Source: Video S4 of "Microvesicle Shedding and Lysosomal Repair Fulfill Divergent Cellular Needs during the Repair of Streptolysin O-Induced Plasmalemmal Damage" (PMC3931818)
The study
The authors expose cultured human cells (HEK 293 and SH-SY5Y) to streptolysin O (SLO), a bacterial toxin that forms pores in the plasma membrane, and film how the cells respond, to study how damaged plasma membrane is repaired.

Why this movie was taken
It is one of several close views of SLO-treated HEK 293 cells. The cells transiently express annexin A1-YFP (shown in yellow), a protein that binds membrane phospholipids when calcium is high. It lies in the cytoplasm when intracellular calcium is low and moves to the plasma membrane when calcium rises; the authors use permanent movement to the membrane as their read-out of lysis. Laser-scanning confocal microscopy, ×63 oil lens, 25 °C, buffer with 2.5 mM calcium; single panel. The movie spans 403 s; with about 64 distinct frames this is roughly 6.3 s per distinct frame (calculated), and many frames in the file are repeats. No clock or scale bar is seen in the frames supplied, and the time of SLO addition relative to the first frame is not stated.

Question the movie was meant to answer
After SLO treatment, where is annexin A1-YFP over time, and does anything change at the cell surface or around the cell?

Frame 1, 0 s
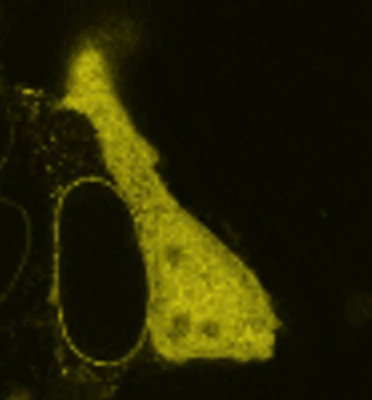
The bright HEK 293 cell still holds annexin A1-YFP in soluble form, so its bulk calcium is probably low and its plasma membrane is either intact or keeping up with any damage. The reporter fills the cell from its narrow process to its broad body, with no brighter rim at the surface. The few round dark areas in the body exclude it, and are perhaps nucleoli in a nucleus that also contains reporter, or vacuoles.

SLO binds membrane cholesterol and assembles into large pores, through which calcium enters down a steep gradient from the 2.5 mM buffer. Annexin A1 then binds acidic phospholipids on the inner membrane face. In other work, annexins help to plug or seal off damaged membrane, pumps restore low calcium, and cells can shed toxin-bearing membrane as vesicles. If repair fails, annexin stays on membranes, which the authors score as lysis.

The neighbour alongside appears to have reached that state already: its annexin outlines a large, empty oval, most likely the nuclear envelope, with scattered puncta outside it and almost no soluble signal. A fainter outline suggests another such cell beyond. Toxin has therefore probably already acted here, and these cells differ in expression, exposure or repair capacity.

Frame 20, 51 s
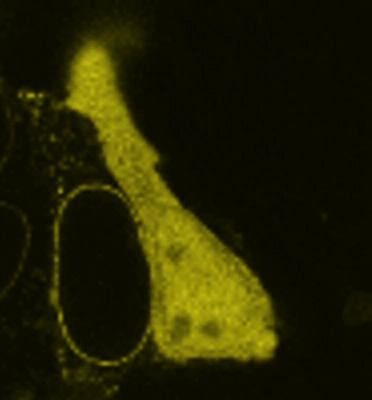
The bright cell is still keeping its bulk calcium low enough for annexin A1 to stay soluble: over these 51 s, the reporter fills the process and body at about the same brightness, and no rim forms at the plasma membrane. That fits either few open pores or repair and calcium pumping that match the leak. Brief or very local calcium entry could escape notice at this sampling.

At the outer basal corner of the body, the ragged edge has become a smoother, rounded lobe filled with reporter. This may be local membrane remodelling or an early bleb, but it remains joined to the cell, so it is not evidence of shedding.

In the neighbour, annexin stays on the oval envelope and the puncta, and no soluble pool returns. This supports the earlier reading of lasting calcium overload and lysis, since resealing with calcium recovery should release annexin from membranes.

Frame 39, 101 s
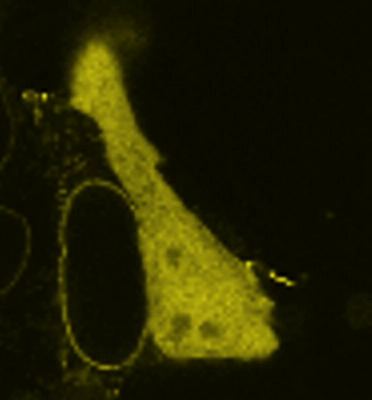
The bright cell now has a thin, mobile strand at its flank in which annexin A1 is at least 1.7 times as bright as in the cytoplasm. A small bump appears there by 67 s, a short hook and then a strand with a bright tip by 75 s, and it then bends while a bright spot stays at its base. It may have grown out, or it may have existed already and swung into the optical section: a lone speck at 59 s lies about where the tip is seen at 75 s, before any strand is in view.

The strand itself need not be a repair structure, because toxin-free cells in this study also carry curling surface strands. Those are usually about half as bright as their cytoplasm, so the annexin loading is what suggests damage. Calcium entering through pores probably drives annexin onto this membrane, while the cell body, evenly filled and without a rim, keeps its calcium low. Holding damaged membrane in a thin strand could limit the leak.

The gap now seen between base and strand does not prove release, since a moving strand can leave the section. Debris from lysed neighbours sticking here is less likely.

The flank below the base has become indented and ragged, perhaps from membrane loss or cortical contraction. The neighbour's annexin stays membrane-bound.

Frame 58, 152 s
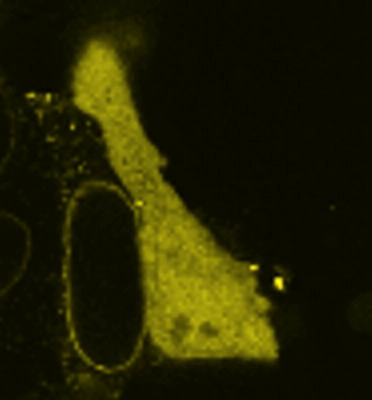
The cell keeps annexin A1 concentrated on a flexible strand anchored at the same spot, while its body holds the reporter in soluble form without a rim. Calcium is therefore probably high in the strand and low in the bulk, implying that a narrow neck or clustered annexin limits exchange between them.

The gap persists to 117 s, but at 128 s a continuous, longer, bent strand runs back to the base, and a thin neck shows again at 144 s. This favours a tethered strand that moves through the optical section over debris or a released fragment. By 144 to 152 s its outer part is a compact, very bright clump. Annexin A1 can bridge membranes, so the strand may be folding onto itself, though it may also be seen end-on. The renewed gap at 152 s again does not prove shedding, and the lone speck by the lower flank at 136 s has no visible origin.

A new annexin spot, present from 136 s, marks the contact with the lysed neighbour; which cell owns it is unclear.

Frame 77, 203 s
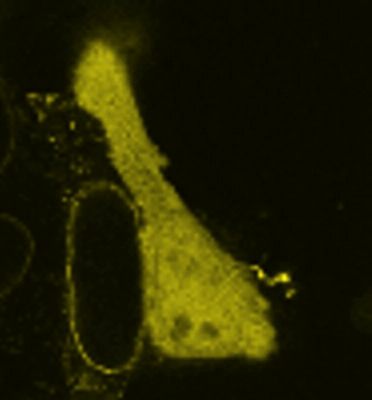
The cell has not lysed, but its calcium response is no longer confined to the flank strand: the process briefly loses soluble annexin A1. At 160 s the signal inside the process is about 12% lower while its edges do not dim, and it recovers by 179 s, with a smaller dip at 184 s. The cell body and the neighbour do not change with it. A weak calcium rise that moved some annexin onto membranes, then reversed, fits best, although a small tilt of the process out of the section is possible. The spot at the neighbour contact is bright at 152 to 160 s, gone by 165 s and back from 184 to 197 s, so it partly tracks these dips and may be a local entry site.

The strand keeps its base. From 160 to 176 s only a short, bent stub is in view and the bright outer clump is missing; faint bodies near the lower flank at 160 and 165 s could be pieces of it, released or merely passing through the section. A curved outer piece reappears by 195 s, and by 203 s a long zigzag strand carries almost as much annexin as at its fullest before. One flexible tether swinging through the section is the simplest reading, though loss and regrowth cannot be excluded. The extended form makes lasting self-folding less likely. The beaded annexin may mark swellings where vesicles could separate, but no release is shown.

The lysed neighbour's annexin stays membrane-bound.

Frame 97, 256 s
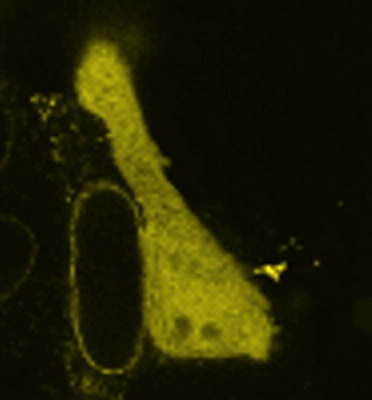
The process goes through a second, stronger reversible calcium response, while the cell body keeps annexin A1 soluble without a rim. From 211 to 224 s the process interior loses soluble annexin, by up to 19% near its tip at 216 s, and recovers by 230 s. Its edges hold their brightness and the neighbour's puncta do not dim. Annexin therefore probably moved onto the membranes of the process for about 15 to 20 s and then let go, as expected if calcium rose briefly and was pumped out or a leak resealed. A slight tilt of the process is the main alternative. The spot at the neighbour contact is at its brightest from 211 s, as the dip begins, but stays until 240 s, vanishes by 243 s and shows again at 248 s, so entry there is plausible but unproven.

The flank strand keeps its attachment site but changes form within seconds: long at 211 s, compact by 222 s, extended again at 224 s, a faint thread with an outer spot at 230 s, and a broad, perhaps looped or branched, head on a thin stalk at 248 s. This supports a flexible tether moving in and out of the section, so changes in its brightness need not mean changes in annexin binding.

Separate annexin-bearing bodies appear beyond it, one at 238 s, two at 243 s and several small ones at 256 s. They are candidates for shed vesicles, but no pinching-off is seen; they could be distal strand segments or debris.

The lysed neighbour's annexin remains membrane-bound.

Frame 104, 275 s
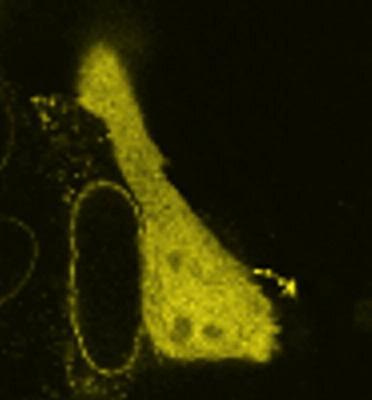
The cell mounts a brief, local calcium response on its side facing the neighbour and still avoids lysis. At 262 s annexin brightens in a row along the edge of its own process at the contact, separate from the neighbour's envelope. The process interior beside the row loses about 8% of its signal, while the rest of the process and the body stay unchanged. By 267 s the row is gone and the interior has recovered. Annexin leaving the cytoplasm as the membrane gains it favours true, reversible binding over membrane merely passing through focus. Together with the earlier dips, this suggests repeated small leaks along this contact that the cell contains each time.

At the flank, the strand at 262 s is a faint stalk that forks, one branch ending in a bright head, which favours branching over the loop I considered at 248 s. By 267 s only a short, V-shaped piece is in view, and by 275 s a long, beaded strand leads from the same base to a bright, angular head. Such rapid recovery fits a flexible tether re-entering the section better than loss and regrowth. Most small bodies beyond it are gone by 262 s and the last by 267 s; they may have drifted away or been distal branches, so shedding remains unproven.

The cell body brightens partway through the 275 s scan, probably a recording change rather than more annexin, because the neighbour's envelope brightens too. The neighbour remains lysed.

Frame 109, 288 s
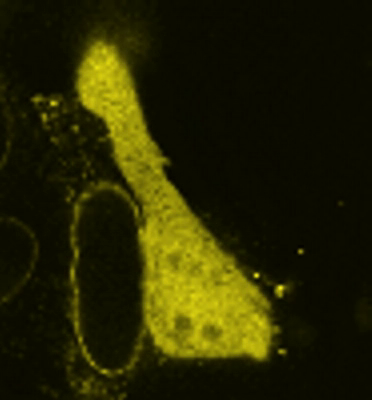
The cell limits its calcium response to small surface structures in this interval: annexin A1 stays soluble in the body and process, no rim forms, no new dip occurs in the process, and lysis has not happened. The whole cell and the lysed neighbour's envelope are both brighter than before 275 s by a similar factor, so this is a recording change and not new annexin. The flank strand thins in view at 280 s while its head stays bright. By 288 s only a bright base spot and a smaller head remain, joined by a barely visible thread. That thread argues against a completed break, so the strand is probably tilting out of the section again, although thinning before separation would look similar.

New annexin-bearing bodies raise the case for shedding without proving it. One lies beyond the head at 288 s. Another lies just off the basal corner, below a small protrusion seen on the lower flank at 280 s, hinting at a second site of membrane remodelling. None is seen detaching. A fainter, more distant speck, present from the first frame, has crept only slowly outward, so it is probably loosely stuck to the glass or on a thin attachment rather than a freshly released vesicle.

The neighbour remains lysed.

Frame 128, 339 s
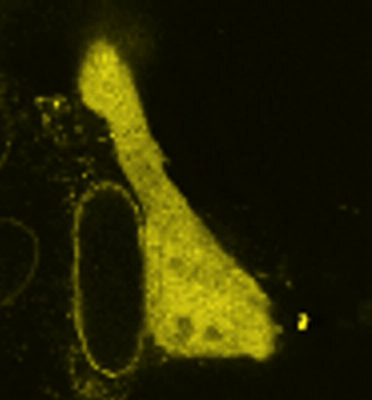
The cell may have shed the annexin A1-rich head of its flank strand, but the frames do not settle it. At 296 to 304 s the head is broad and bright, folded against the flank. By 315 to 323 s only a thin, bent or forked strand is in view, and at 331 s a beaded stalk again carries a bright head. At 339 s a compact, bright body lies well away from the cell, level with its lower flank, with no visible connection and only faint traces near the base. It holds about half the annexin signal the strand showed at 331 s. Losing it would carry away any toxin pores in that membrane, though SLO itself is not imaged. A tether outside the optical section could equally hold it, as separate-looking pieces earlier were followed by the whole strand's return, and any pinching-off fell between frames.

A second, smaller annexin-rich body stays at the basal corner from 288 to 331 s, shifting slightly against the cell, and is gone by 339 s. It may have been released or have left the section. It is much dimmer than the body seen at 339 s, so that body is more likely the strand's head.

The cytoplasm keeps its soluble annexin with no rim, so the cell has not lysed. The small lower-flank protrusion persists, and a second faint spot has joined the distant speck since about 299 s.

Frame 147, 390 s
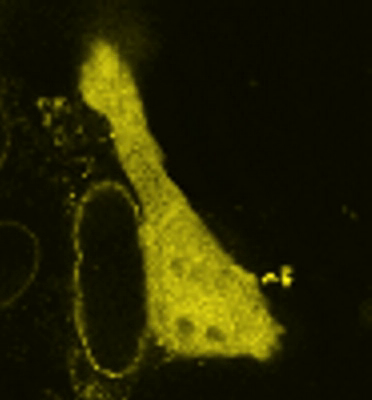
The cell has probably kept its annexin A1-rich strand attached. The separate body is still off the lower flank at 347 s as bright pieces return near the strand's base, and at 355 s base, beads and outer body form one broken line, as expected of a single beaded tether partly outside the optical section. Counted together, these pieces hold about as much annexin signal as the strand did at 331 s. A row of separating vesicles remains possible. By 363 s a continuous stalk carries an upturned end, and by about 385 s only a small bright piece is in view. By 390 s a short piece with a bright head at the same site again carries the full earlier signal. The outer body has therefore more likely folded back than been lost, although replacement by newly bound annexin cannot be excluded.

The cell body still holds soluble annexin with no rim, more than six minutes into the movie, and the process shows no further sudden dip. Any damage response is local now, probably because the narrow strand confines calcium and pores, even without proven shedding. A small annexin spot sits on the process edge facing the neighbour at 339 s and persists to 390 s, a possible lasting patch of bound membrane. The lower-flank protrusion persists without becoming annexin-rich, which weakens its case as a second repair site. The neighbour remains lysed.

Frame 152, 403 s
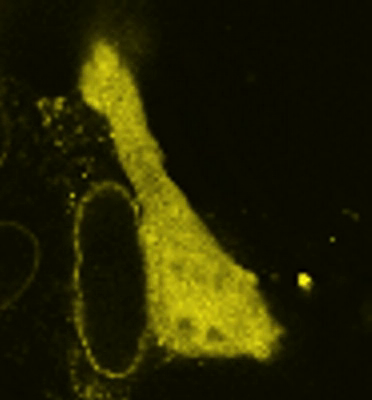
The cell ends the movie with soluble annexin A1 in its body and process and no rim, so it has kept bulk calcium low and avoided lysis, while an annexin-rich body lies off its flank. By 395 s the bright base and stalk are out of view and only the compact head remains. By 403 s the head sits farther out, rounder, with just a faint spot between it and the old attachment site. It holds about 60% of the annexin signal the strand showed at 390 s.

This is what release of toxin-damaged membrane would look like, but the similar separation at 339 s was followed by the strand's return. The faint spot may mark a tether still running outside the optical section, and the movie stops before this can be tested. A small new speck beyond the head is another possible vesicle, of unseen origin.

Overall, the cell met its damage in two ways: annexin stayed concentrated on one mobile flank strand for over five minutes, and the process showed brief responses around 160, 216 and 262 s that reversed within seconds to tens of seconds. Both are consistent with local leaks that were contained, whereas the neighbour's annexin never left its membranes.

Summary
SLO pores let calcium leak into cells, and calcium makes annexin A1 bind membrane. The cell survives if repair and pumping keep up with the leak. The bright HEK 293 cell kept annexin soluble in its body from 0 to 403 s, so its bulk calcium probably stayed low. Its visible responses were local and of two kinds. From about 67 s an annexin-rich bump and then a mobile strand came into view on one flank; the strand folded, extended and branched at the same site (for example 128, 203, 262 and 275 s). Its annexin, at least 1.7 times as bright as the cytoplasm, suggests high local calcium there. Separately, the process lost up to 12% (160 s) and 19% (216 s) of its soluble annexin and recovered within about 20 s. At 262 s its edge facing the neighbour briefly gained annexin. These look like small calcium rises that the cell reversed.

Compact annexin-rich bodies lay apart from the cell at 339 and 403 s. The first separation was followed by the strand's return by 355 to 363 s, with its full signal back by 390 s, so a tether outside the optical section remains possible. The neighbour's annexin stayed on its probable nuclear envelope and on puncta throughout, consistent with lysis before the movie began.

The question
The movie answers it partly. In the bright cell annexin stays cytoplasmic, with no lasting rim (0, 152, 256, 339 and 403 s), apart from the brief losses in the process and the edge row at 262 s, so this cell does not meet the lysis criterion. The surface changes, because an annexin-rich strand is present by 75 s and persists, in and out of view, at one site. Toxin-free cells in this study also carry curling surface strands, usually about half as bright as their cytoplasm, so the annexin loading, not the strand's existence, is the likely sign of damage. Around the cell, annexin-bearing bodies appear (243, 256, 288, 339 and 403 s), and one stays at the basal corner from 288 to 331 s. They look like shed membrane, and shedding is a known defence against SLO (PMC8926344), but no detachment is resolved, and one optical section cannot exclude tethers or drifting debris. SLO is not imaged, so toxin removal is not shown, nor is the strand shown to be needed for survival.

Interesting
The process's dips partly coincide with an annexin spot at the neighbour contact, which is bright at 152 to 160 s and 211 to 240 s. Calcium may enter there, perhaps where membrane is strained or toxin has collected. I am confident of the dips, because the body and the neighbour do not share them, and fairly confident that annexin bound membrane at 262 s. A small tilt of the process could contribute to the dips at 160 and 216 s. A calcium dye with fast z-stacks would test this.

The neighbour's annexin-lined oval narrows by about 23% between 0 and 403 s and lengthens by about 6%. The edge farther from the surviving cell moves while the nearer edge hardly does, and a second lysed cell's outline shifts the same way. The nucleus may be deforming or its surroundings may be pulled toward the survivor. I am fairly sure of the narrowing but unsure of the cause. A DNA dye and a nuclear-envelope marker would help.

The surviving cell loses a side projection toward the neighbour's remains between 0 and 152 s. It may be withdrawing a contact, perhaps through cortical contraction. I am moderately sure of the change and unsure of the mechanism. Actin imaging, with and without myosin inhibition, would help.

The strand keeps one base, and the rest of the surface forms nothing as large. Pores may cluster there, or calcium may be trapped in a thin protrusion that already existed. I am confident of the single persistent base in this section only. Labelled SLO, a membrane-targeted calcium sensor and photobleaching of the strand would separate these.

